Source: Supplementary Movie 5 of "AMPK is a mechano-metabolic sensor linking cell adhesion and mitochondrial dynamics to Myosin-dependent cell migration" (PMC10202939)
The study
The authors compare human cancer cell lines that move in different ways on or in collagen I matrices, and examine their adhesion, energy metabolism, mitochondria and actomyosin cytoskeleton.

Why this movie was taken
It is part of the basic description of mitochondrial organisation in living cells, and is paired with a movie of the related line A375P. It shows one live, untreated A375M2 human melanoma cell, a line derived from A375P by three rounds of lung colonisation in mice. Red is MitoTracker Deep Red (mitochondria), blue is Hoechst (nucleus) and green is LifeAct-GFP (F-actin). It is a single-panel 3D reconstruction. The first half shows mitochondria and nucleus only; the second half adds the actin channel, so the appearance of green is a display change. Cells for this imaging were on top of collagen I, filmed as z-stacks by spinning-disk microscopy (100x oil). The printed clock reads 00:00 in the first frame and 00:27 in the last; its units are not stated (probably min:s), and it may restart for the second half. No scale bar is visible.

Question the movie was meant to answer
What are the shape, arrangement and behaviour of the mitochondria in this cell, and what do its actin structures look like?

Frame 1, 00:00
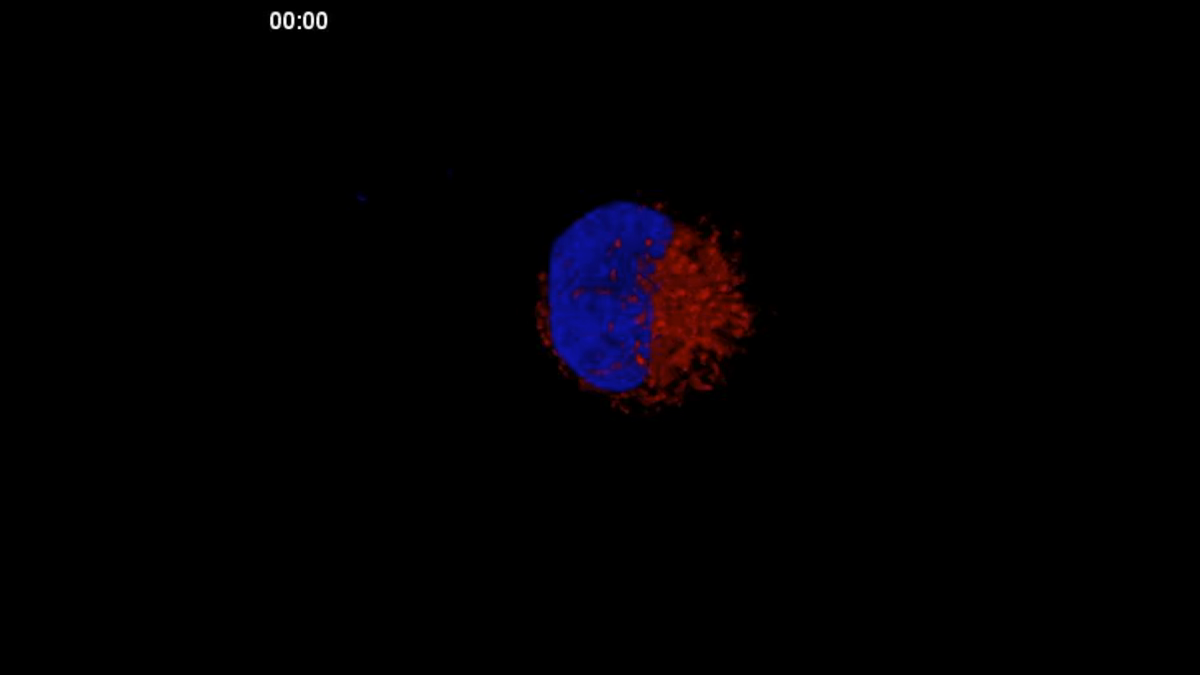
This A375M2 melanoma cell is resting on collagen I. In other work, these cells typically move in a rounded, amoeboid way, with weak adhesions and strong Rho-ROCK-driven myosin II contraction that squeezes the cortex and pushes out blebs. That machinery consumes ATP, which mitochondria and glycolysis supply. Mitochondria travel along microtubules, are anchored partly by actin, and are continually reshaped by fusion and fission, so their form and placement may reflect how a cell meets its energy needs. MitoTracker Deep Red enters them largely by membrane potential, so the labelled organelles were probably polarised when they took it up. The movie asks how they are arranged and, later, what actin structures accompany them.

At the start the cell is strongly polarised inside: the large nucleus occupies one side, and most mitochondria crowd against its flattened to slightly indented face, probably around the centrosome. Only a thin, broken layer lines the opposite side, and a few mitochondria lie over the nucleus, perhaps in surface folds. At the edge of the mass they appear as dots and short rods, with no long tubules reaching outward. This suggests a compact, rounded cell with short mitochondria, although the dense core could hide a connected network. The cell border is not yet visible, and a single frame cannot show direction of movement.

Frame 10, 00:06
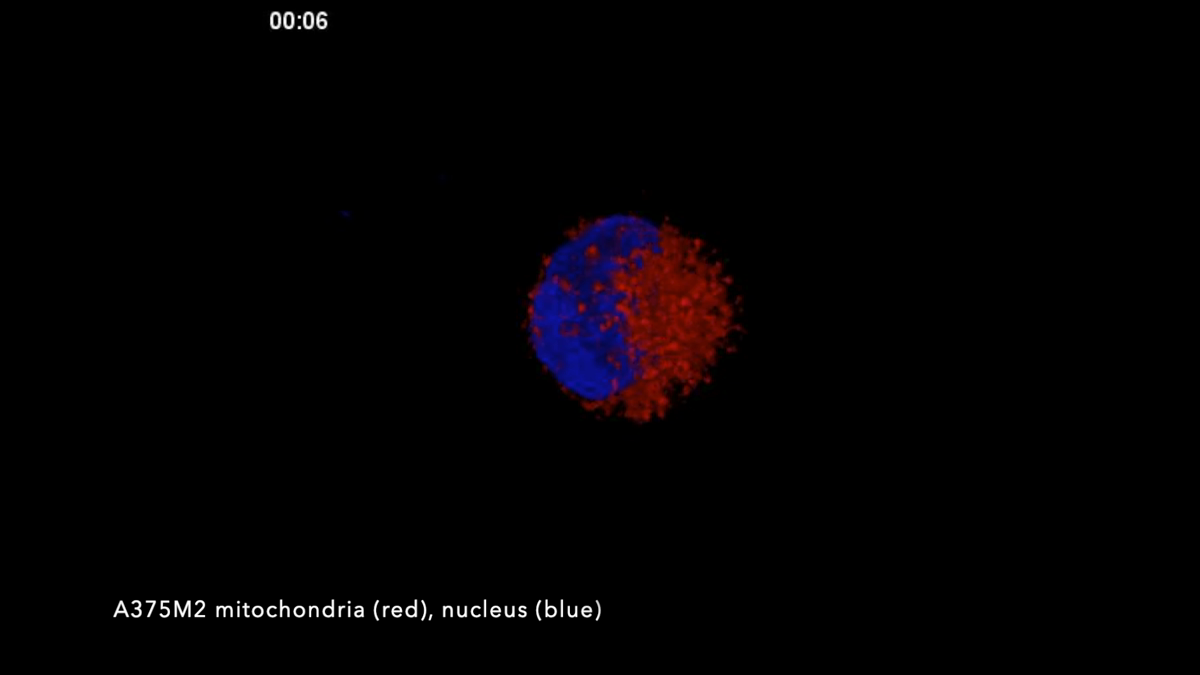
The A375M2 cell keeps its internal polarity while the mitochondria within it change places: one large nucleus lies to one side and most mitochondria stay packed into a cap against it, but the pattern of individual mitochondria no longer matches the opening image, even allowing for a small shift or turn. The nucleus, the mitochondrial mass and a faint speck outside the cell have moved together by about a tenth of a cell diameter or less, which is mostly drift, and the axis from nucleus to cap has tilted by only about 7 degrees. Mitochondrial transport along microtubules is the likely cause of the new pattern; some rolling of this round cell cannot be excluded. This is the first new image since 00:00, so the moves themselves were not recorded, and the clock's units are unknown.

The cap now spreads over the edge of the nucleus, and about two dozen separate mitochondria dot its surface, with others on its far rim, so the nucleus is enclosed in a thin, uneven shell. Mitochondria at the cap's edge still look like grains and short rods, supporting a short, probably fragmented population. The crowded core cannot be resolved, and no single fusion, fission or transport event can be followed.

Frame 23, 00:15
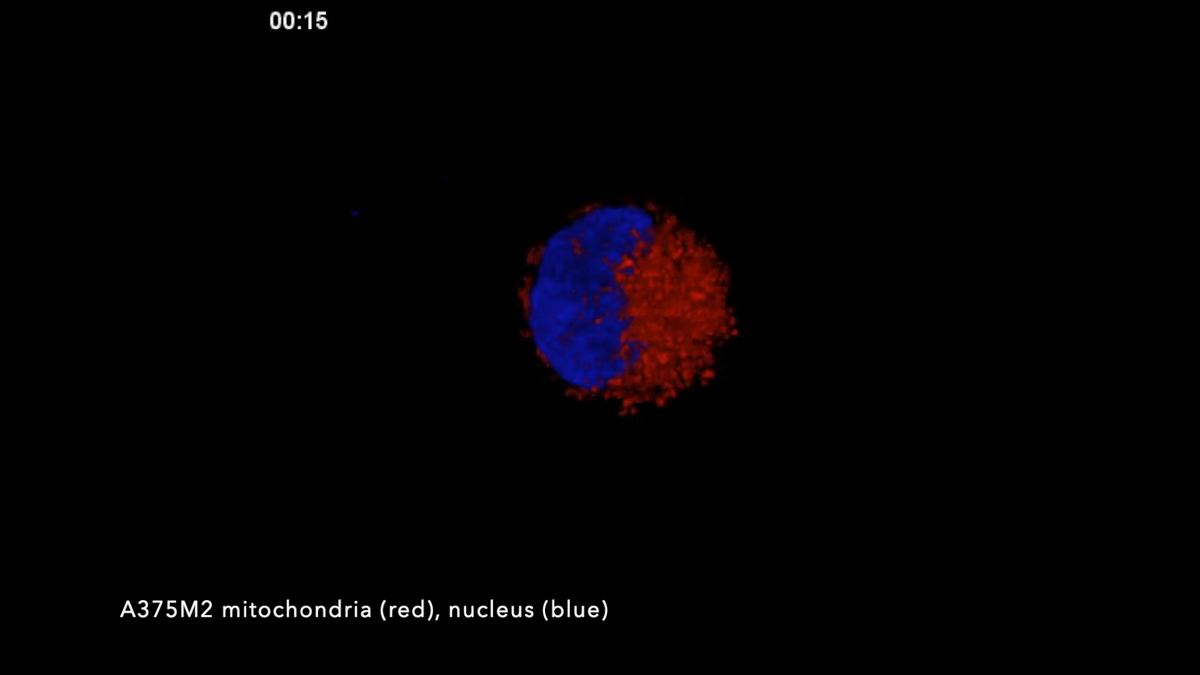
The A375M2 cell keeps its lopsided layout, with the mitochondrial mass still packed against one face of the nucleus and no sign of dispersal or outgrowth. The axis from nucleus to cap stays within about 10 degrees of its earlier direction, so the polarity is stable, yet the individual mitochondria again occupy new positions. The nucleus and the outside speck have shifted by unequal amounts, all under a tenth of a cell diameter; a small movement of the cell, or of a loose speck, would explain that.

The face of the nucleus is now more sparsely covered, with about fifteen separate mitochondria in place of roughly two dozen, so the shell is patchy and its members come and go. Others line the far rim, perhaps in the thin cytoplasm between nucleus and cortex. On the inner face, the nuclear border is irregular and mitochondria sit in its small notches. Such close packing would fit dynein drawing them along microtubules toward a centrosome beside the nucleus, or simply a bulky nucleus leaving most of the cytoplasm on one side; neither is labelled. The edges remain granular, while the dense core still hides any network.

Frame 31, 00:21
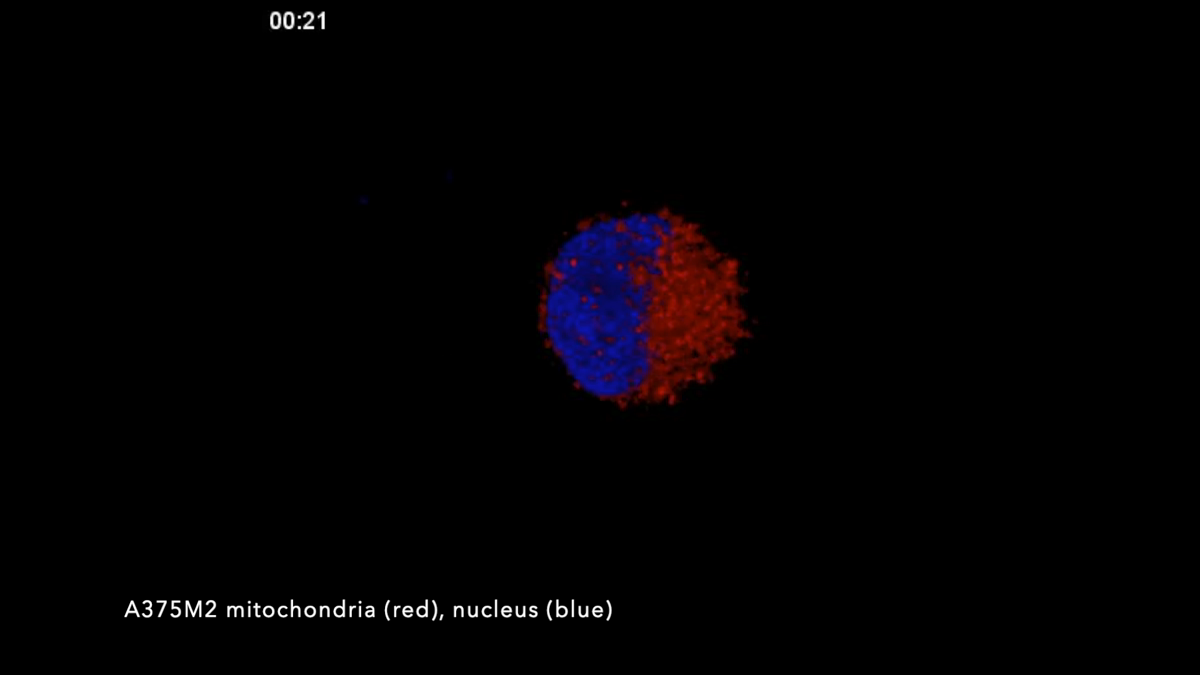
The A375M2 cell holds its asymmetric layout, with the dense mitochondrial mass still against one face of the nucleus and no outgrowth or dispersal, while the mitochondria around it are redistributed once more. The axis from nucleus to cap has tilted by about 10 degrees at most, so the cell has not turned round in the plane, but the fine mitochondrial pattern cannot be matched to the previous image. A slight roll could contribute; continued movement of short mitochondria is the simpler reading.

About twenty separate, dot-like mitochondria now stud the nuclear surface, a few more than before, and others line its far rim. The sparse shell is therefore a lasting feature whose members change. These mitochondria probably occupy the thin cytoplasm between nuclear envelope and cortex, where there is little room for a thick layer.

The short, separate look persists at the edges of the mass, which favours a fragmented population. However, a rod seen end-on also looks like a dot, so length remains uncertain, and no fission or fusion event can be followed.

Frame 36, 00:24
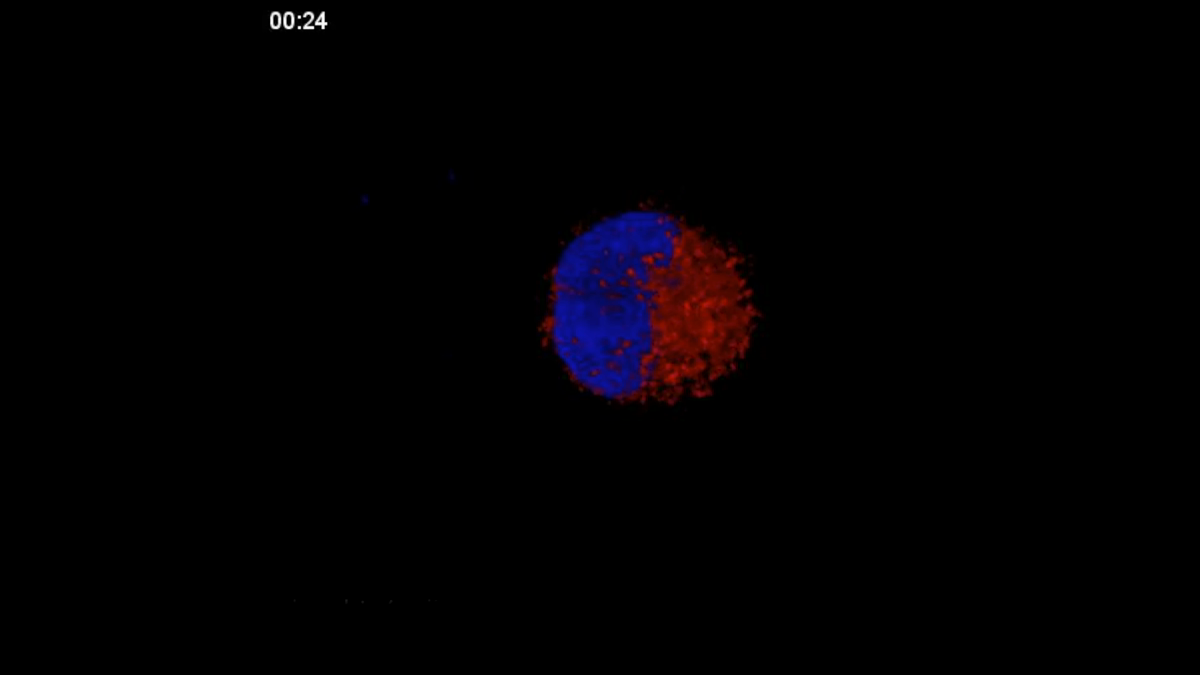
The A375M2 cell keeps its mitochondrial mass gathered against one face of the nucleus, while the details inside that layout change. The nuclear border shows a clear notch under a rounded lobe, with short mitochondria packed into it. A similar lobe and notch were visible at 00:00, and the nucleus keeps nearly the same length and width, so this may be a standing indentation that shows better now, not a new one. A fainter band crosses the nucleus, perhaps a shallow fold. Such features suggest a pliable nucleus moulded by the crowded cytoplasm beside it, or by pericentrosomal microtubules, which are not labelled.

The separate mitochondria over the nucleus form a different pattern again. The outside specks have barely moved, so drift of the field cannot be the reason. Mitochondrial transport is likely, with slight cell or nuclear rolling still possible. The clock advances in steps of three, as in a time-lapse of z-stacks; its units are not stated, and individual tracks are lost between steps. The cap thus persists while its members are rearranged, still without long tubules reaching outward.

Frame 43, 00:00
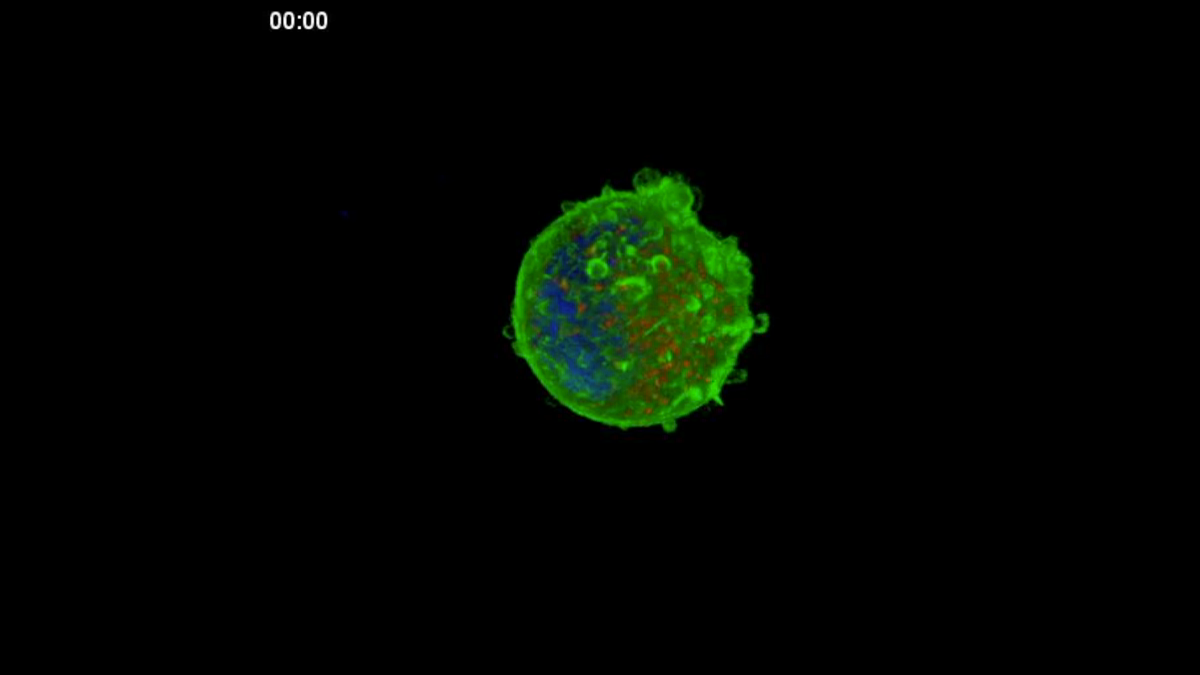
The clock has restarted with LifeAct-GFP added, and the nucleus and mitochondria are the ones shown earlier under 00:06, so this is an early volume seen again and not a later response; the printed time is only a loose guide. F-actin now shows the A375M2 cell to be almost spherical, bounded by a continuous cortex with no broad lamellipodium or long stress fibres. Small round protrusions with actin rims dot its edge, and rings and arcs on its surface are probably similar blebs seen face-on. In other work, myosin II tension drives cytoplasm out where membrane detaches from cortex; actin then reassembles under the bleb membrane and helps retract it. Rimmed blebs here are probably in that later phase, while newborn, actin-poor ones would be missed.

About nine-tenths of the bleb area beyond the round body lies on the mitochondria-facing half, while the cortex beside the nucleus is smoother. Mitochondria could supply ATP nearby, but blebs may simply form where cytoplasm is plentiful. The mitochondria appear to remain inside the cortex, making my earlier idea of surface folds less likely. The patchy nucleus reflects overlying actin, not fragmentation.

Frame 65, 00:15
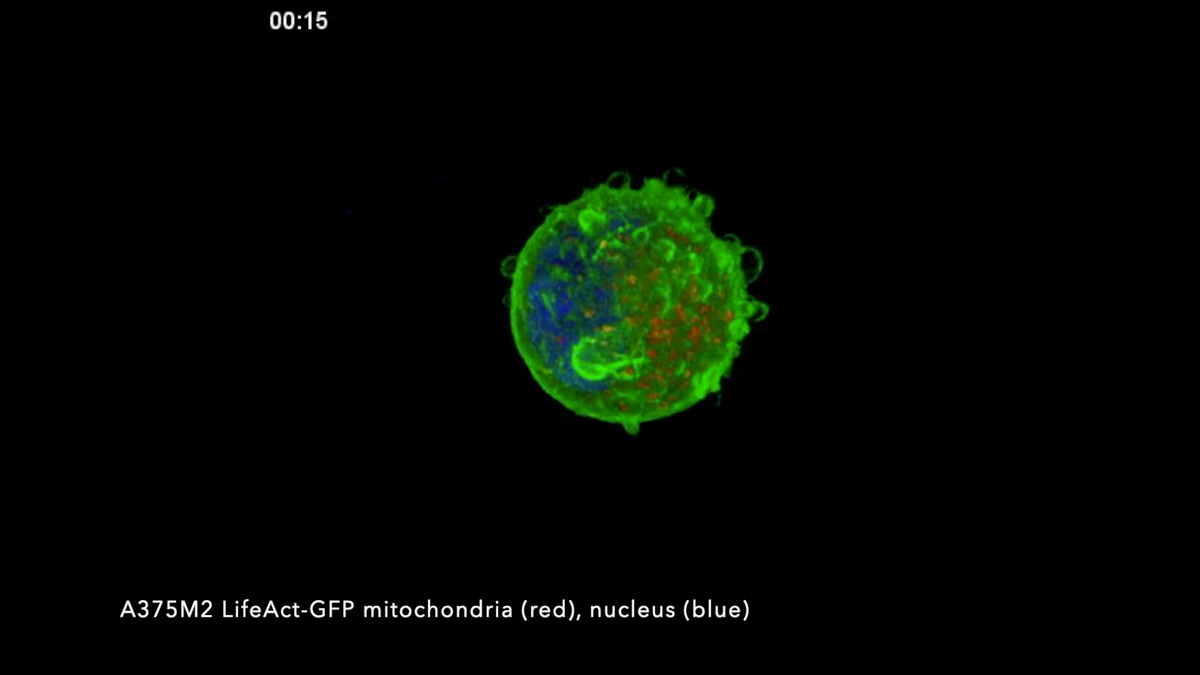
The A375M2 cell remodels its surface while its body stays round, at the same radius to within about two per cent, and in place. The broad bleb cluster on the mitochondria-rich side has shrunk to lower bumps, and new thin-rimmed blebs stand out nearby, at the top and at one spot beside the nucleus. Turning the view would carry a bleb pattern around, not replace it, so this is real turnover. Blebs in other cells swell for about 10-30 s and retract over 1-2 min (PMC4632591). Replacing so many within 15 s would be unusually quick, so the clock may well be counting minutes; then many cycles separate these images and no single bleb can be followed.

About four-fifths of the bleb area still lies on the mitochondria-facing half, so the bias outlasts individual blebs, while the cortex beside the nucleus remains mostly smooth. The blebs at the edge show no clear mitochondria, so any local ATP would have to diffuse in. A large hooked F-actin band now overlies the nucleus, probably a big bleb's rim seen face-on or a cortical fold. The mitochondria remain short and grouped beside the nucleus, in a different pattern from the image shown under the same reading without actin.

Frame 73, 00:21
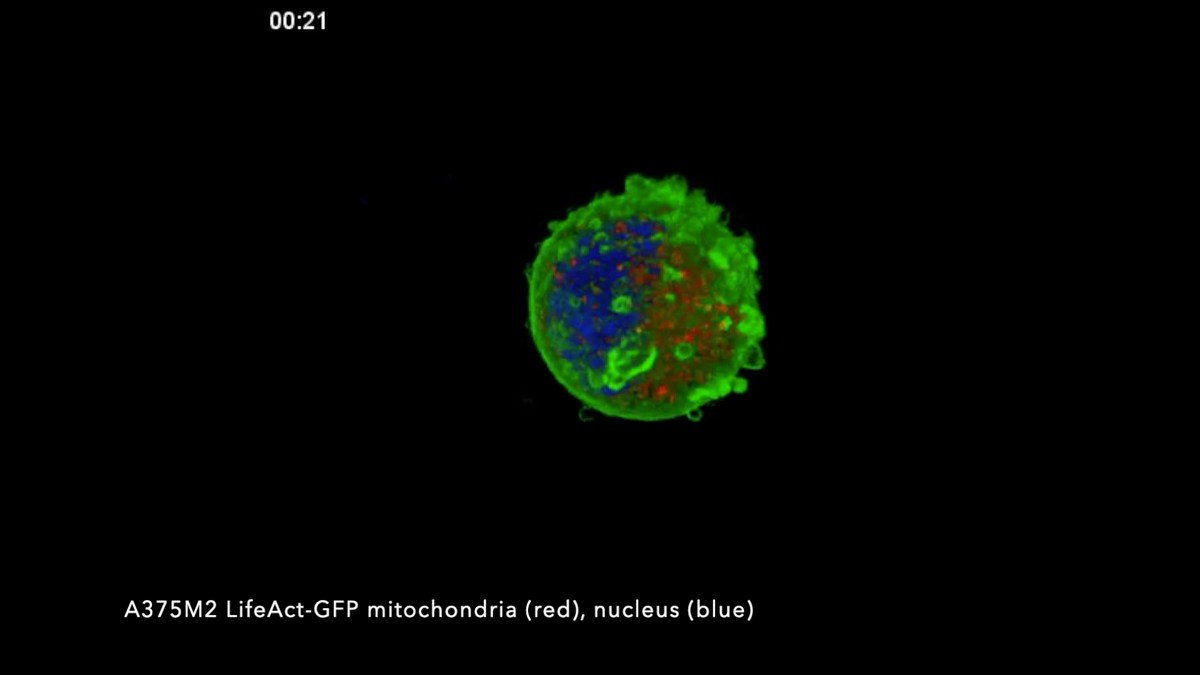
The A375M2 cell keeps replacing its blebs without changing its rounded body. Most thin-rimmed blebs from the last view are gone, and the upper and mitochondria-rich edges now carry broad, F-actin-dense lumps. These are probably clustered blebs whose cortex has reassembled and is being pulled in by myosin II, which is not labelled. A few thin-rimmed blebs remain low on the cell, and rings on its face mark others, so neighbouring blebs are probably at different stages.

The cortex beside the nucleus stays mostly smooth, so the bias persists. The hooked band over the nucleus has become a compact, wrinkled loop, fitting a large bleb crumpling as it retracts; its persistence also suits a long-lived fold or repeated blebbing at one site.

Mitochondria remain short and capped against the nucleus; they stand out more, probably under less surface actin. The cell's sideways shift is largely shared by an outside speck, so it looks like drift rather than migration: vigorous blebbing here produces no clear travel.

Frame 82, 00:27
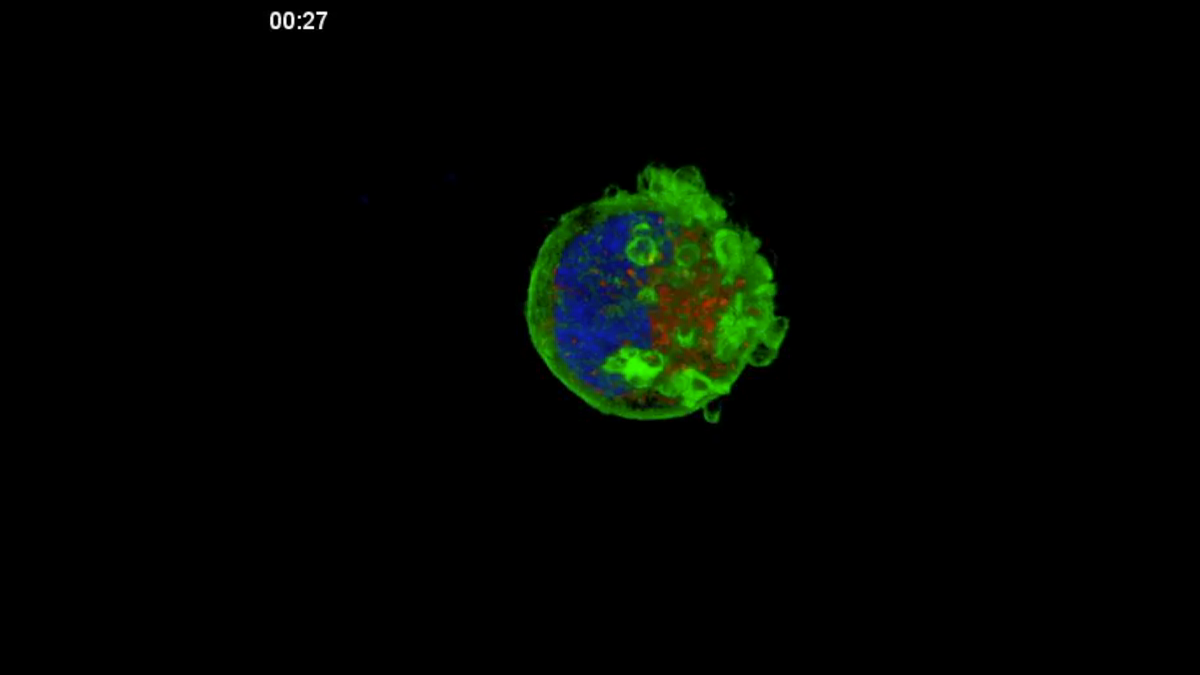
The A375M2 cell now concentrates its blebbing even more on the mitochondria-rich side, where about 95 per cent of the bleb area lies, up from roughly three-quarters. Thin-rimmed blebs stand out from the upper cluster and the far edge beside F-actin-dense folds, while the cortex around the nucleus has lost most of its small blebs. The main clusters stand close to where they stood at 00:00, so the cell seems to re-use preferred sites while individual blebs turn over. New protrusion alongside apparent retraction fits ongoing pressure-driven cycles. The bias could reflect weaker membrane-cortex attachment there, more available cytoplasm or nearby ATP supply; the movie cannot separate these.

The wrinkled loop over the nucleus has become a bright, chambered patch at the same site, as expected if myosin II is crumpling a bleb cortex, though new blebs there could look similar.

Mitochondria still form a granular cap along the nucleus's inner face. This is the same volume shown earlier under 00:24, so that face still carries its notch and only looks straighter under the actin. A few mitochondria appear among the bleb bases, perhaps only by overlap, while the rimmed edge blebs look largely empty. The opposite edge stays put, so the cell extends blebs without clear travel: a rounded, blebbing cell with short-looking, juxtanuclear mitochondria, though a network within the dense core remains possible.

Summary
This A375M2 cell stays rounded on collagen I while its cortex and mitochondria rearrange. The second half shows the series again with LifeAct-GFP added, but image and clock are only loosely tied: the first actin image (00:00) is the volume shown earlier under 00:06, the two 00:15 images differ, 00:21 matches, and the final 00:27 image is that shown under 00:24 and 00:27 in the first half. Only five mitochondrial and four actin images are actually displayed. In related work, myosin II tension drives blebs out, and actin then reassembles beneath them and pulls them back; myosin is not labelled here.

From 00:00 to 00:24, most mitochondria stay packed against one face of the nucleus, with a sparse shell around the rest, and the axis from nucleus to cap varies by only about 10 degrees. Individual mitochondria change places in every new image.

With actin shown, large bleb clusters (00:00) give way to lower bumps and thin-rimmed blebs (00:15), then dense lumps (00:21), then dense folds with fresh-looking blebs (00:27). About 75-95 per cent of the bleb area lies on the mitochondria-facing half. The cell's shifts are small and mostly shared with an outside speck. Blebbing produces no clear travel.

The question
The arrangement is clear: a lasting juxtanuclear cap and a sparse shell. The shape is less certain. Most mitochondria that stand out separately are dots and short rods, less than a tenth of the cell's diameter, suggesting fragmentation, but the dense core could hide a network. Their behaviour is restless: the fine pattern cannot be matched between images, whereas the same comparison recognises it in the paired A375P movie, where the cell is elongated and resolved profiles reach greater lengths. High mitochondrial motility is therefore likely, though slight rolling of this round cell could contribute; fission, fusion and tracks cannot be followed. The actin is answered well: a continuous cortex, many rimmed blebs and folded patches, and no broad lamellipodium or long stress fibres. One cell of each line cannot show what is typical.

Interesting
First, blebs favour the mitochondria-rich side and return to similar sites: the clusters at 00:00 and 00:27 nearly coincide. Local ATP, weaker membrane-cortex attachment or simply more cytoplasm could explain this. A review reports that amoeboid cancer cells work at low ATP, with AMPK promoting both mitochondrial fission and myosin II activity (PMC13286362), so short mitochondria beside blebs need not mean a rich local supply. Imaging an ATP sensor, ezrin and myosin II, then displacing mitochondria with a recruitable kinesin, would separate these.

Second, the cap persists while its members are reshuffled. Microtubule motors could maintain it, or the bulky nucleus could simply leave the space. Faster imaging with labelled microtubules, with nocodazole, would test this and show whether the notched nuclear face, seen at 00:00 and 00:24, is a standing indentation.

Third, a hooked F-actin band over the nucleus (00:15) becomes a wrinkled loop (00:21) and a dense, chambered patch (00:27), at one site. This may be one bleb or fold crumpling, or repeated blebbing at a weak spot; confidence is low. Imaging every few seconds with membrane and myosin markers would decide.

